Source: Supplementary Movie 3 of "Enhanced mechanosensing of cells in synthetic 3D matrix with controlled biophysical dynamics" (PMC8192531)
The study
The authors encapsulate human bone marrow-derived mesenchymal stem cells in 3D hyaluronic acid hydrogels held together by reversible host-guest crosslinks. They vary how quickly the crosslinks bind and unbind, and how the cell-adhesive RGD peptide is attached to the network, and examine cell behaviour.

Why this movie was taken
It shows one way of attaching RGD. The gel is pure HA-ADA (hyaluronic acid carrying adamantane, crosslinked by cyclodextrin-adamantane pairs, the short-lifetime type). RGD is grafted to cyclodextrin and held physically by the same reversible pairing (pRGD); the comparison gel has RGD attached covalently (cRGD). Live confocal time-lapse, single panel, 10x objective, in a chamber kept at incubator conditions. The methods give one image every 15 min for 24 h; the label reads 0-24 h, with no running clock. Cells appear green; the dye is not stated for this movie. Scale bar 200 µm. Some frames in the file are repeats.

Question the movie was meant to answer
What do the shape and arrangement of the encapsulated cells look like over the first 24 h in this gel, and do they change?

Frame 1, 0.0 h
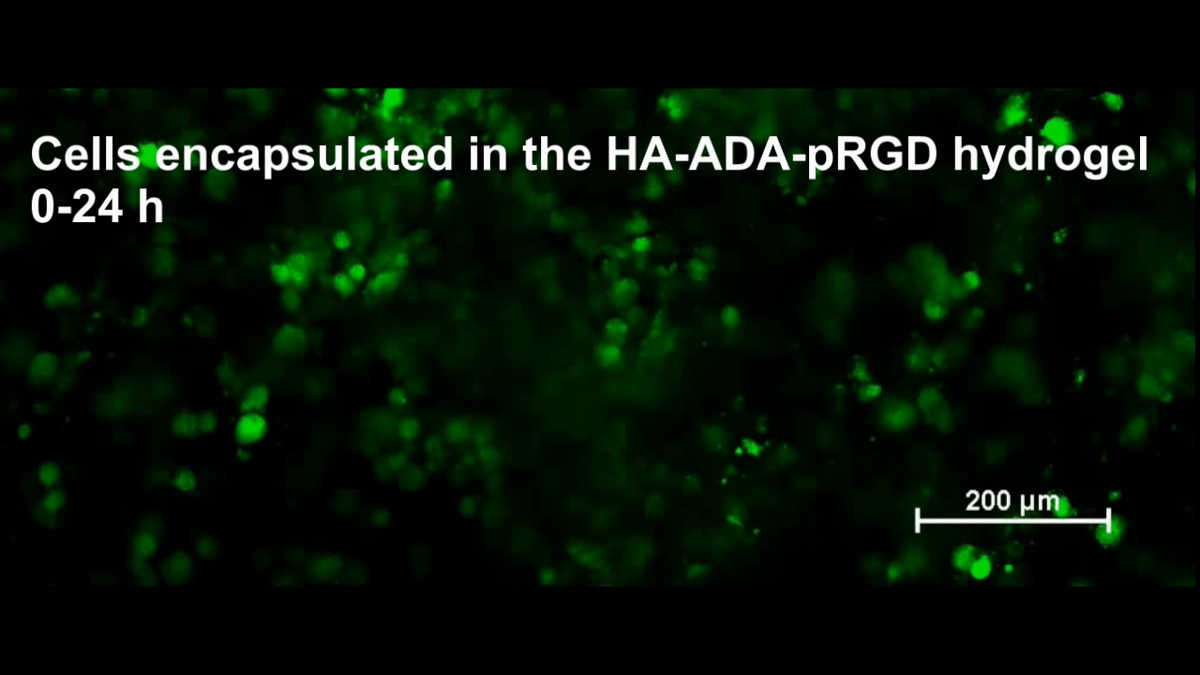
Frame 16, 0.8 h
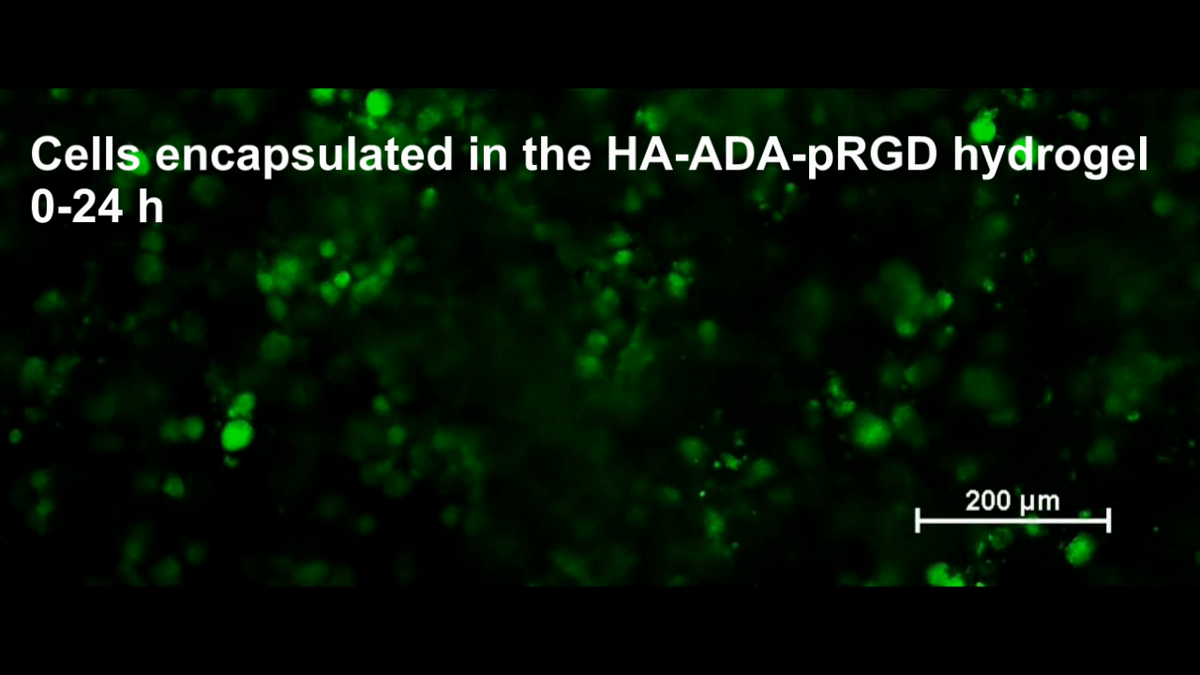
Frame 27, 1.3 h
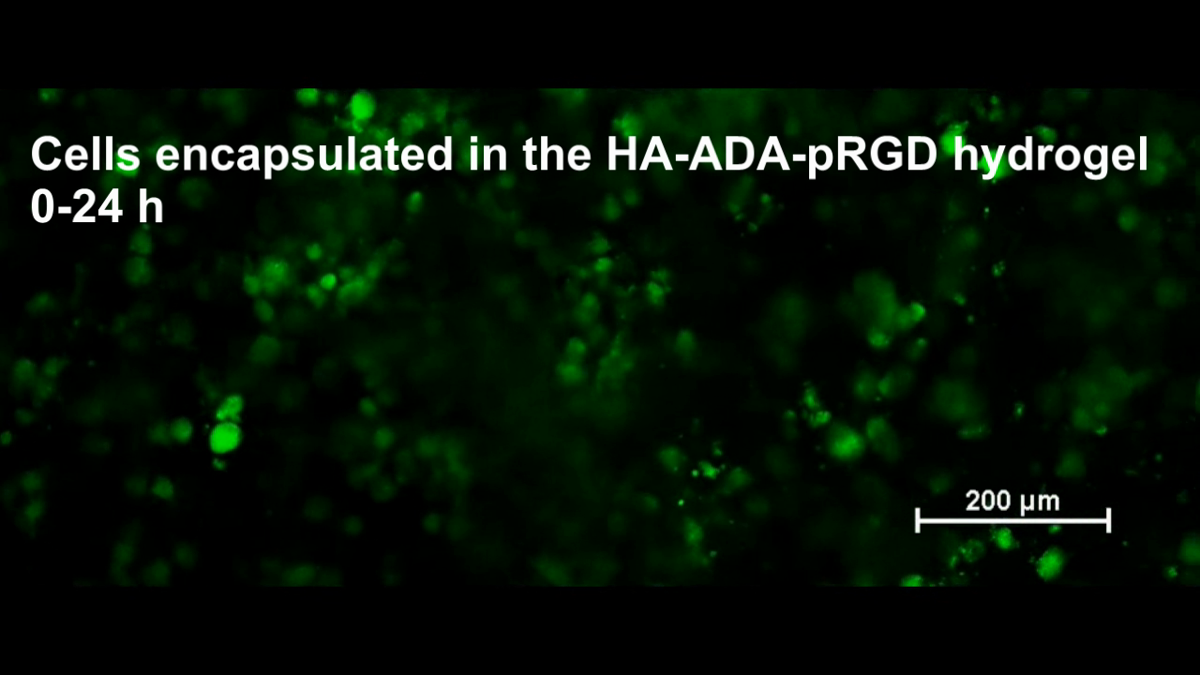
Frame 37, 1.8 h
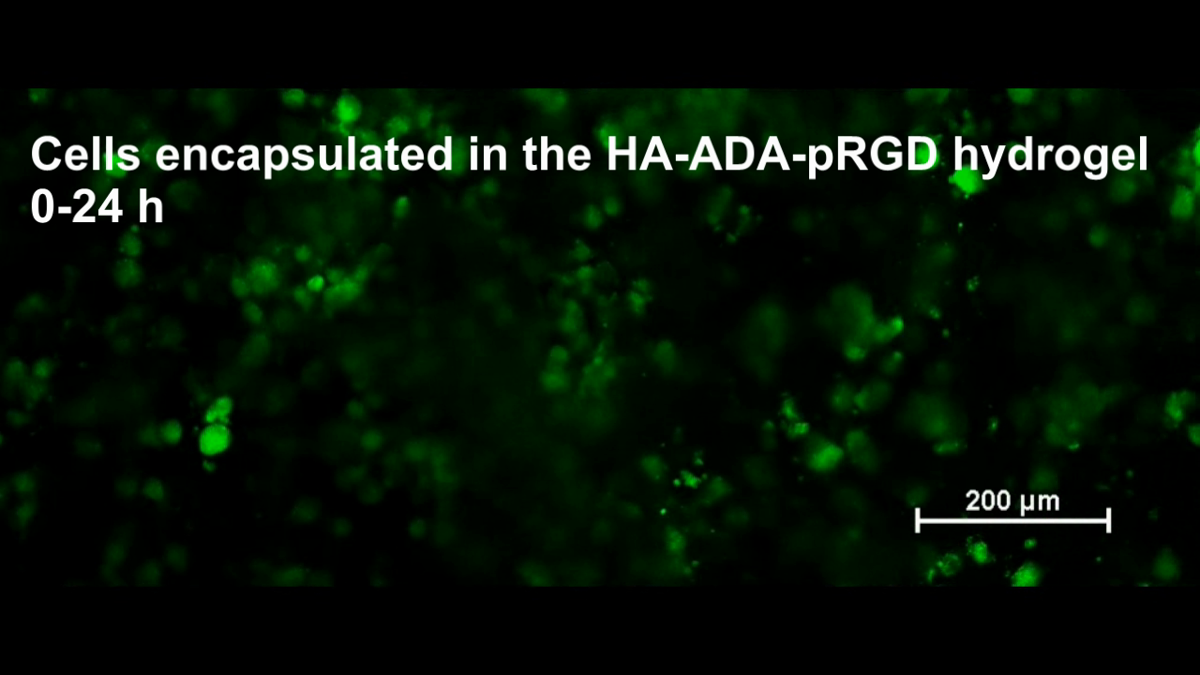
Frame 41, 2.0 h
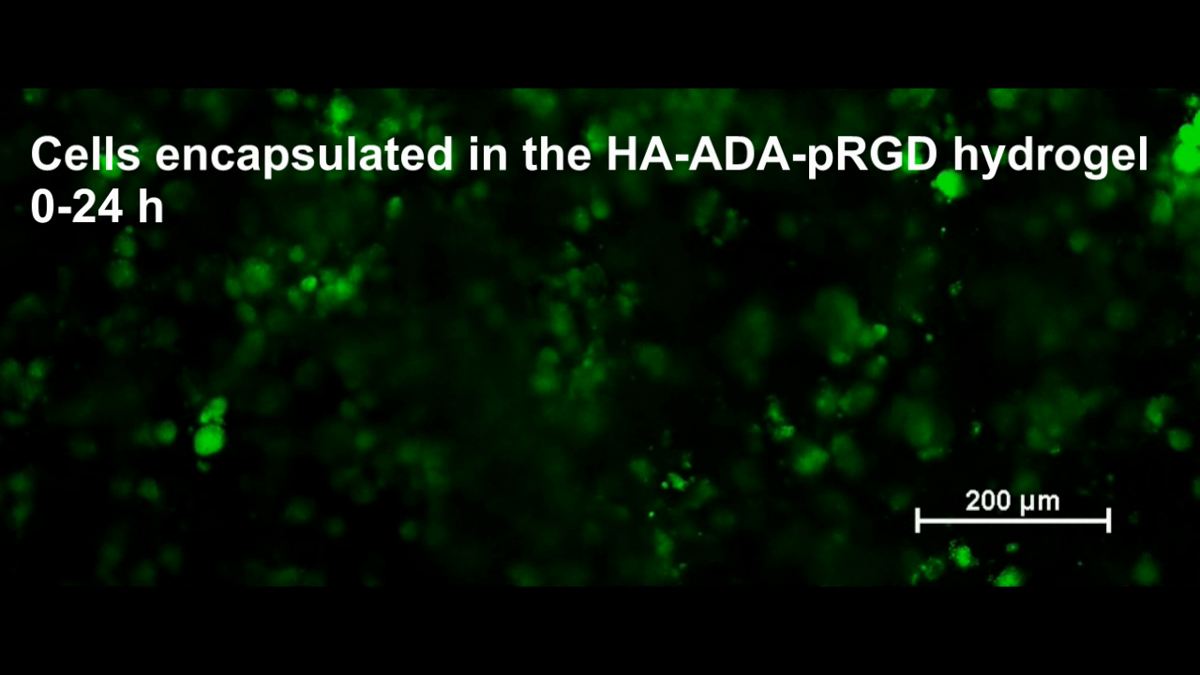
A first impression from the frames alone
The gel shortens by about 15% along one axis in 5 h and hardly at all across it. Frames and notes: round cells, blurred cells at other depths and granular fragments share one displacement gradient. It speeds up to about 2 h and then slows, with little change across the main axis. Established: short-lived host-guest networks creep and flow under small sustained loads. Inference: free swelling would lengthen the gel and even drying would shorten both axes, so slumping, edge flow past a held boundary or one-sided attachment fits better. Cells are still round, so spread-cell traction is an unlikely engine, though weak summed traction is not excluded. It matters because cells here are brought closer without migrating, so uncorrected distance or clustering measurements would mistake matrix flow for cell behaviour.

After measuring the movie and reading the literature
Soft gel squeezes along one axis, carrying cells
In one filmed gel, the patch in view shortened by about 15% in one direction and on average almost not at all in the other over five hours, carrying still-round stem cells about 0.1 to 0.2 mm and closer together, although what pushed or pulled it was not tested.

No test of the cause is possible here: there is no cell-free gel, bead, inhibitor, edge view or depth series. What follows is one pRGD gel, one field, and one comparison gel.

In this movie the stem cells stay round, but the gel around them does not stay still. Tracking 436 of 633 patches through 22 distinct images of the first 5.3 h shows the tracked material moving to the lower left, by about 80 um on the slow side and about 208 um on the far side. It is shortened by 15.5% (95% 14.7-16.2%) along an axis within a few degrees of its travel. Across that axis the mean change is not resolved, though quarters range from -1.9 to +3.6%. All 4 of 4 quarters shorten, by 9.9 to 18.5%. The rate peaks near 2 h and then falls about fourfold. Sharp and blurred patches give nearly the same gradient, with small residual differences that may reflect depth. Synthetic images with a known squeeze, or with translation only, are read correctly. The observation is confirmed for these hours.

It is not rigid drift. A rigid gel tilted by the required 32 degrees would take one side hundreds of micrometres out of focus; patches stayed correlated, although sharpness fell by 2-24%. After about 12 h the weak remaining shortening lies on a different axis.

The covalent-RGD movie, 1 of 1 testable, shows 6.9% along one axis and 0.5% across in 5 h, so shortening is not seen only with physically held RGD. But its motion is not along its shortening axis, and in its first 2 h both axes shorten. That the spreading gel shortens less argues weakly against cell traction.

The cause is inferred. The paper's mechanics show half-relaxation in about 4 s; by my extrapolation about a pascal would suffice. Weight, a meniscus, uneven swelling, water loss or weak traction could supply that. Passive gel mechanics is likeliest (about 55%), traction about 20%. The first reader's dismissal of swelling and drying is too strong: adhered dynamic gels can dry anisotropically.

The paper cites this movie only for round shape; the two figures cited with it, Fig. 4d and Supplementary Fig. 10, show static cells, and keyword searches of its supplements found no gel motion. The nearest paper opened concerns drying without cells, and creep and contraction of cell-laden gels are known generally. What remains new is the strain field in this one gel. Practically, cell spacing here changes without migration, and rigid drift correction would not remove it.

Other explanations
(1) Summed weak cell traction in a one-side-held gel, about 20%. For: 10 million cells/mL; by rough inference pascals are possible. Against: pRGD cells stay round, and the spreading cRGD gel shortens less in the same hours (6.9 v 15.5%); but that is one gel each, unmatched in mounting and position, and many cRGD cells are still round in those hours. (2) Uneven swelling or drying, about 25%, counted in the passive total. The first reader's exclusion is too strong: swelling elsewhere can compress this field, and adhered dynamic gels can dry anisotropically. No edge in view, so untested. (3) Tilt or curling, under 5%: cos factor 0.845 needs 32 deg and about 640 um differential height. Patches stayed correlated; sharpness nevertheless fell in 4 of 4 quarters, by 2, 18, 24 and 12%, so some focus change is present. (4) Drift, zoom or scanner distortion, about 3%: drift is rigid, overlay fixed, axis and strain change with time. (5) Individual migration, about 3%. Remainder (about 14%) unknown.

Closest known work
Nearest opened: PMC11317490. Dynamic, but not covalent, gels dehydrate anisotropically while adhering to a wall, through reorganisation under stress. Same: directional shape change of a dynamic gel at a held boundary. Differs: drying to xerogel in tubes, no cells, not in medium. Left as new: a measured one-axis strain field in 1 cell-laden HA-ADA-pRGD gel, with a weaker counterpart in 1 cRGD gel. PMC13511902 (opened): review naming hydration, stress relaxation, creep and traction as causes of shape change in cell-laden gels; printed constructs, no such strain map. PMC6145256 (opened): fast-relaxing boronate gels with hMSCs, swelling ratio stable over 7 days; no bulk in-field flow in passages read. PMC12421499 (opened): guest-host HA network with MSCs; in vivo volume change only in passages read. PMC11355451 (not opened, abstract opening only): stage drift alignment.

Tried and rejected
Cell-body squeeze test was too noisy to decide (0.96 +/- 0.04 v control 0.884). Sharpness as a depth proxy: residuals differed by up to about 4 px between sharpness terciles and correlated with sharpness; a quadratic fit reduces but does not abolish this, so a small depth-dependent motion is not excluded. A check ran out of memory and a check printed nothing; both were redone. Movies 2 and 4 are static renderings. The first reader's exclusion of swelling and drying was not upheld.

